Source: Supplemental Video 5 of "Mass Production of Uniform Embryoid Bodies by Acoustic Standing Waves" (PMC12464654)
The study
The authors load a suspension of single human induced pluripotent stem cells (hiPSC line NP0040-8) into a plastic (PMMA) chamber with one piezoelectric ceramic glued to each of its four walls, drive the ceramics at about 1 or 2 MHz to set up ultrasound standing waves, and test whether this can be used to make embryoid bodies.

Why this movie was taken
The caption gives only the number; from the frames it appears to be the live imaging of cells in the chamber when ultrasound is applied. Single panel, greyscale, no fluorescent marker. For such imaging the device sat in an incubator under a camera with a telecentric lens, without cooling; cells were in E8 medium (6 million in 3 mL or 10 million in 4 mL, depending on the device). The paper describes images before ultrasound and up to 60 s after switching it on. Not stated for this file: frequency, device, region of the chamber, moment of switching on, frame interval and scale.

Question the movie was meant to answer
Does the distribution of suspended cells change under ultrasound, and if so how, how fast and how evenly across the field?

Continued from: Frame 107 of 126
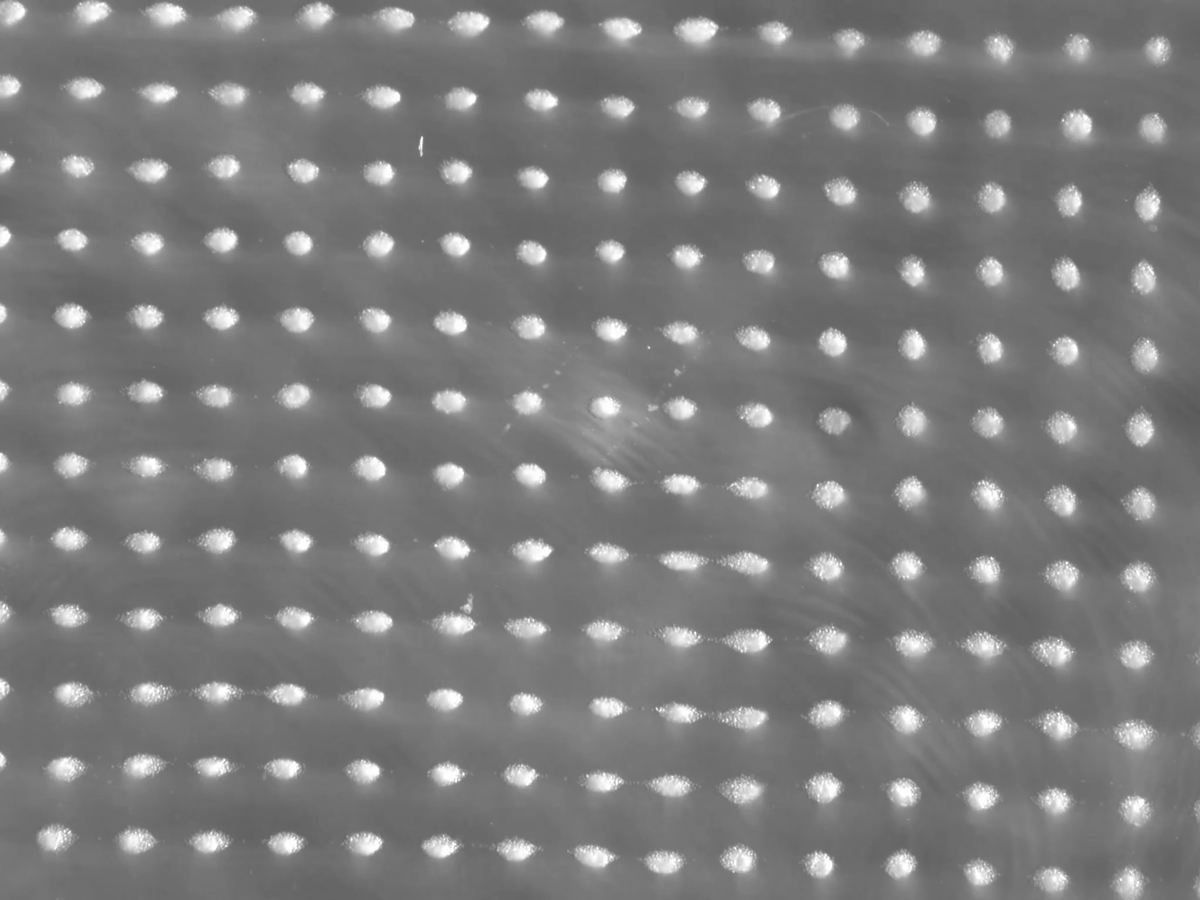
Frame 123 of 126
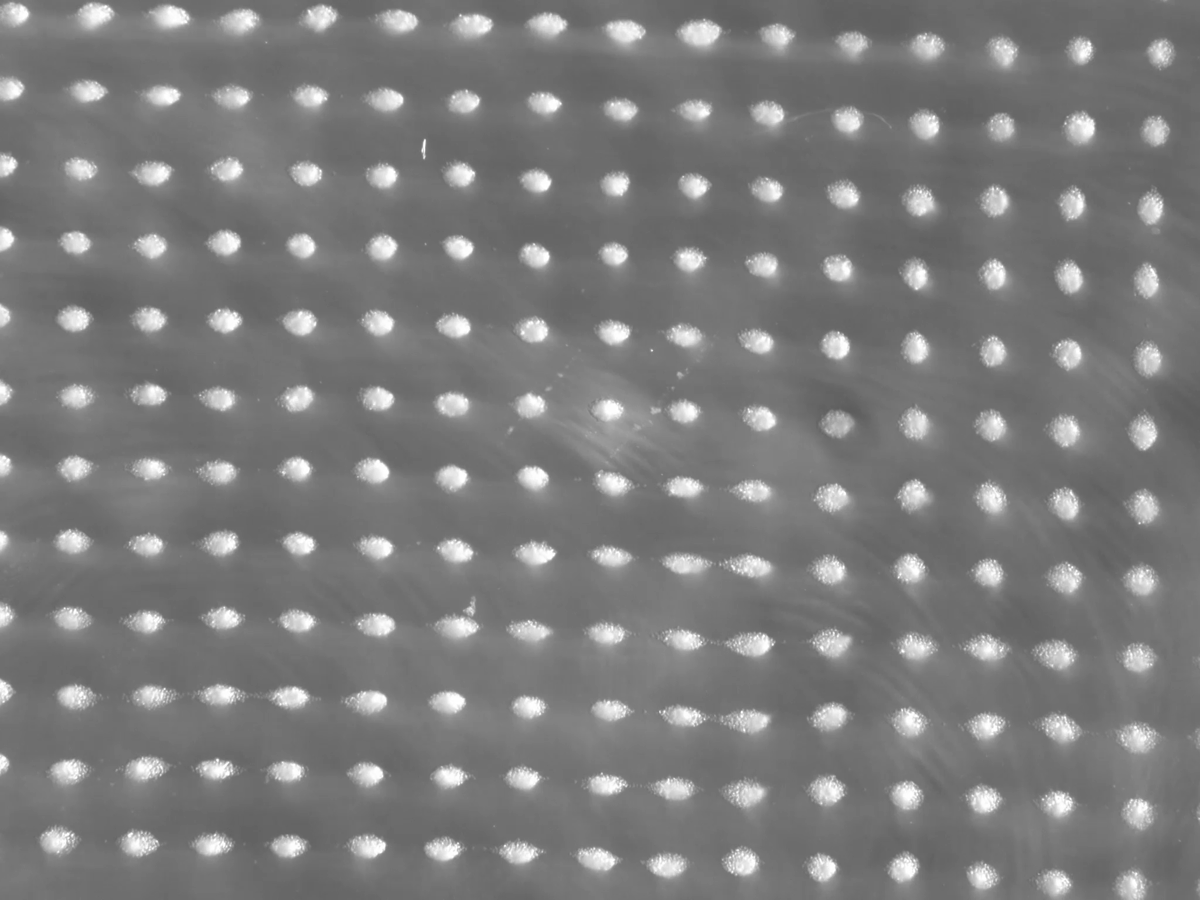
The stem cells stay in their traps while the heaps keep growing very slowly: bright area rises by another 4% in about nine heaps in ten, and the glow beside most of them fades a little further without disappearing. No heap rounds up, merges or leaves its node, and a few sparse bridges remain. The collective shift again includes marks fixed to the chamber, so it is not cell migration. The supply is dwindling rather than exhausted, and the sound field and the supporting surface probably keep the arrangement stable.

Confinement is not weaker along the rows everywhere, because many heaps in the last columns at one side are elongated across the rows instead. The balance between the crossed waves probably varies over the chamber, although oblique viewing of any remaining column could contribute.

Across roughly 190 nodes, redistribution is therefore widespread and regular, but heap size and shape are not identical, with bright area varying by about 11% between heaps. The grainy, anisotropic heaps are best called cell aggregates. Calling them embryoid bodies would require cohesion without sound, compaction and, later, differentiation, none of which is shown here.

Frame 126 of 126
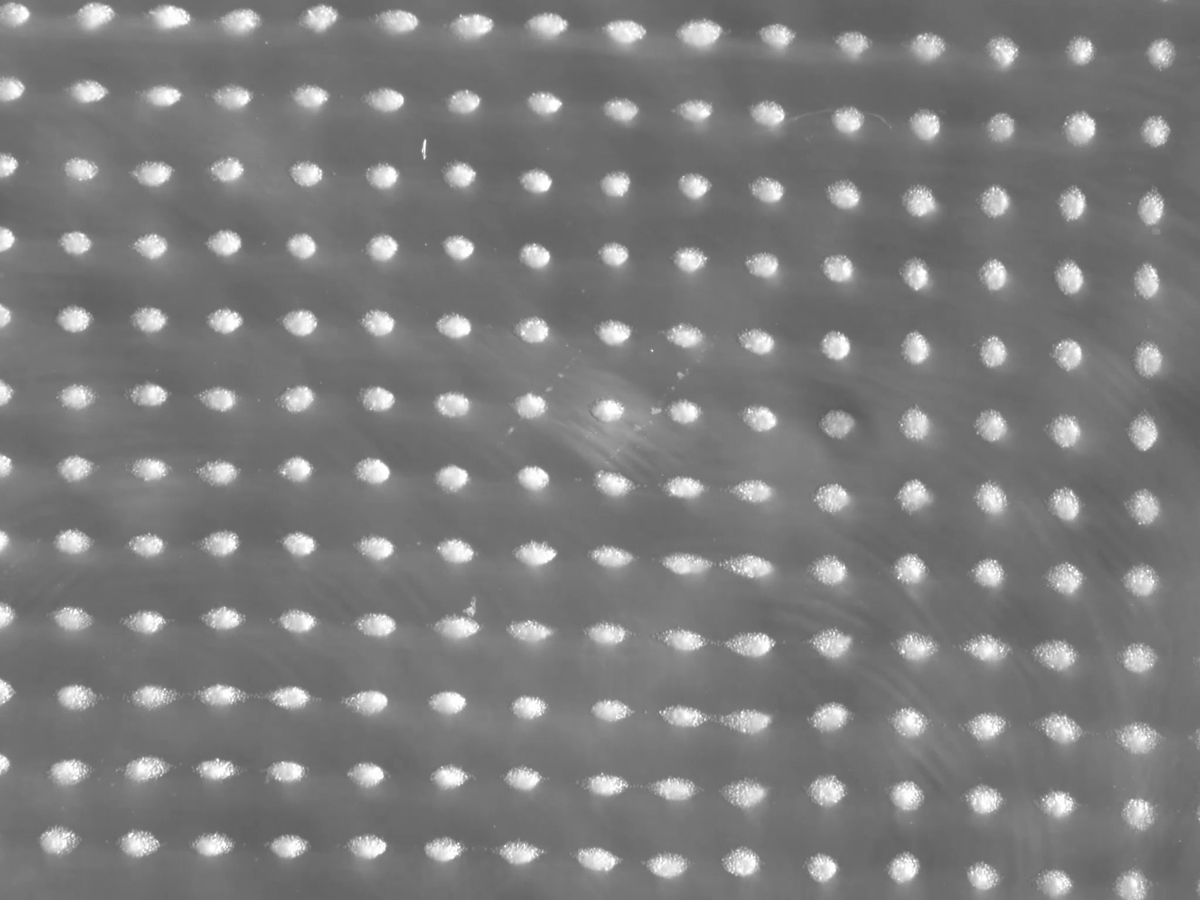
The stem cells stay where the traps collected them: over these last three frames no heap rounds up or leaves its node, any growth is below about 1%, and the sparse dotted bridges between heaps persist. Some blurred glow still lies beside many heaps, so settling is probably unfinished when the movie ends. The grains in the heaps also keep nearly the same arrangement, so the cells are not visibly circulating, which argues against strong streaming at this level.

This stillness qualifies the idea that sound is holding the cells. Heaps resting on the floor would also stay put under their own weight, so the ending cannot separate active trapping from passive rest, or from early adhesion.

Taken together, the movie shows dispersed cells sorting sideways within a few frames, then filling roughly 190 regularly spaced heaps ever more slowly, probably by settling plus a few stragglers drawn in along the rows. The pattern spans the whole field, but heap size and shape vary. Transport and crowding are therefore shown. Survival, cadherin-based cohesion and embryoid body formation would need hours of culture and a test without sound.

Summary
Dissociated human induced pluripotent stem cells are carried passively by sound, with no cell response needed. A standing wave probably pushes the cells, slightly denser and stiffer than medium, toward pressure nodes, and crossed waves make a grid. Real-time durations are unknown because the frame interval is not given and may be uneven. Through frame 9 the suspension is mixed and drifts as a bulk flow that dies away. Faint crossed bands appear in frame 10 and separate spots by frame 12, so sound probably came on at about frames 9 to 10. By frame 32 the clouds have tightened, with grains of single cells or small clumps beside a blurred glow. From then on the grainy heaps fill, fastest to about frame 64, while the glow gradually draws in, probably because columns of trapped cells sink onto the floor or a levitation plane. Stragglers between heaps creep along the rows into the nearer one. Growth slows but does not stop: heap area still rises about 4% per 15 frames after frame 92, and some glow remains at frame 126. The heaps neither merge nor leave their places. Crowding gives the cells a chance to rebuild E-cadherin junctions, but neither junctions nor compaction is shown.

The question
Yes, the distribution changes: a dispersed suspension becomes about 190 regularly spaced heaps. The movie answers "whether" and "how" clearly at the level of cell redistribution (frames 1 to 32), although the switch-on is inferred and there is no run without sound. "How fast" is answered only in frames: a lattice within about three frames of the first bands, then filling that slows steadily from frame 32 to the end without reaching a true plateau. "How evenly" is answered partly: the lattice spans the field with similar spacing both ways (within about 4%) and heap areas vary by about 11%, but shape and filling rate differ by region, and the rest of the chamber is unseen. Embryoid body formation is not tested.

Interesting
1. Each heap seems to be filled mainly from its own column, without neighbours merging. Node spacing, liquid depth and cell density could therefore set starting aggregate size. In the study's Supplemental Video 4, apparently filmed through the same optics, nodes are twice as far apart and heaps about twice as wide, which fits and suggests that this movie is the 2 MHz case. Moderately sure; settling is inferred. Test: image from the side, vary depth and density, and count cells per heap.

2. Heap outlines vary by region: most are elongated along the rows, those in the last columns at one side tend to be elongated across them, and others are rounder. Local force balance probably shapes them, and could bias early embryoid body shape. The pattern is clear, the cause uncertain. Test: map the pressure field with beads, rebalance the drives, then follow shape over hours with E-cadherin imaging and with sound off, with or without calcium chelation.

3. Grains between heaps move away from mid-gap toward the nearer heap, quickly at first and then very slowly, and a few never arrive. Slow movers may lie where the force along the row is weakest, rub on the floor, or be small fragments or dying cells, since acoustic force scales with volume. The motion is clear, the reason for lagging is a guess. Test: viability dye, size measurement and a non-adhesive floor coating.

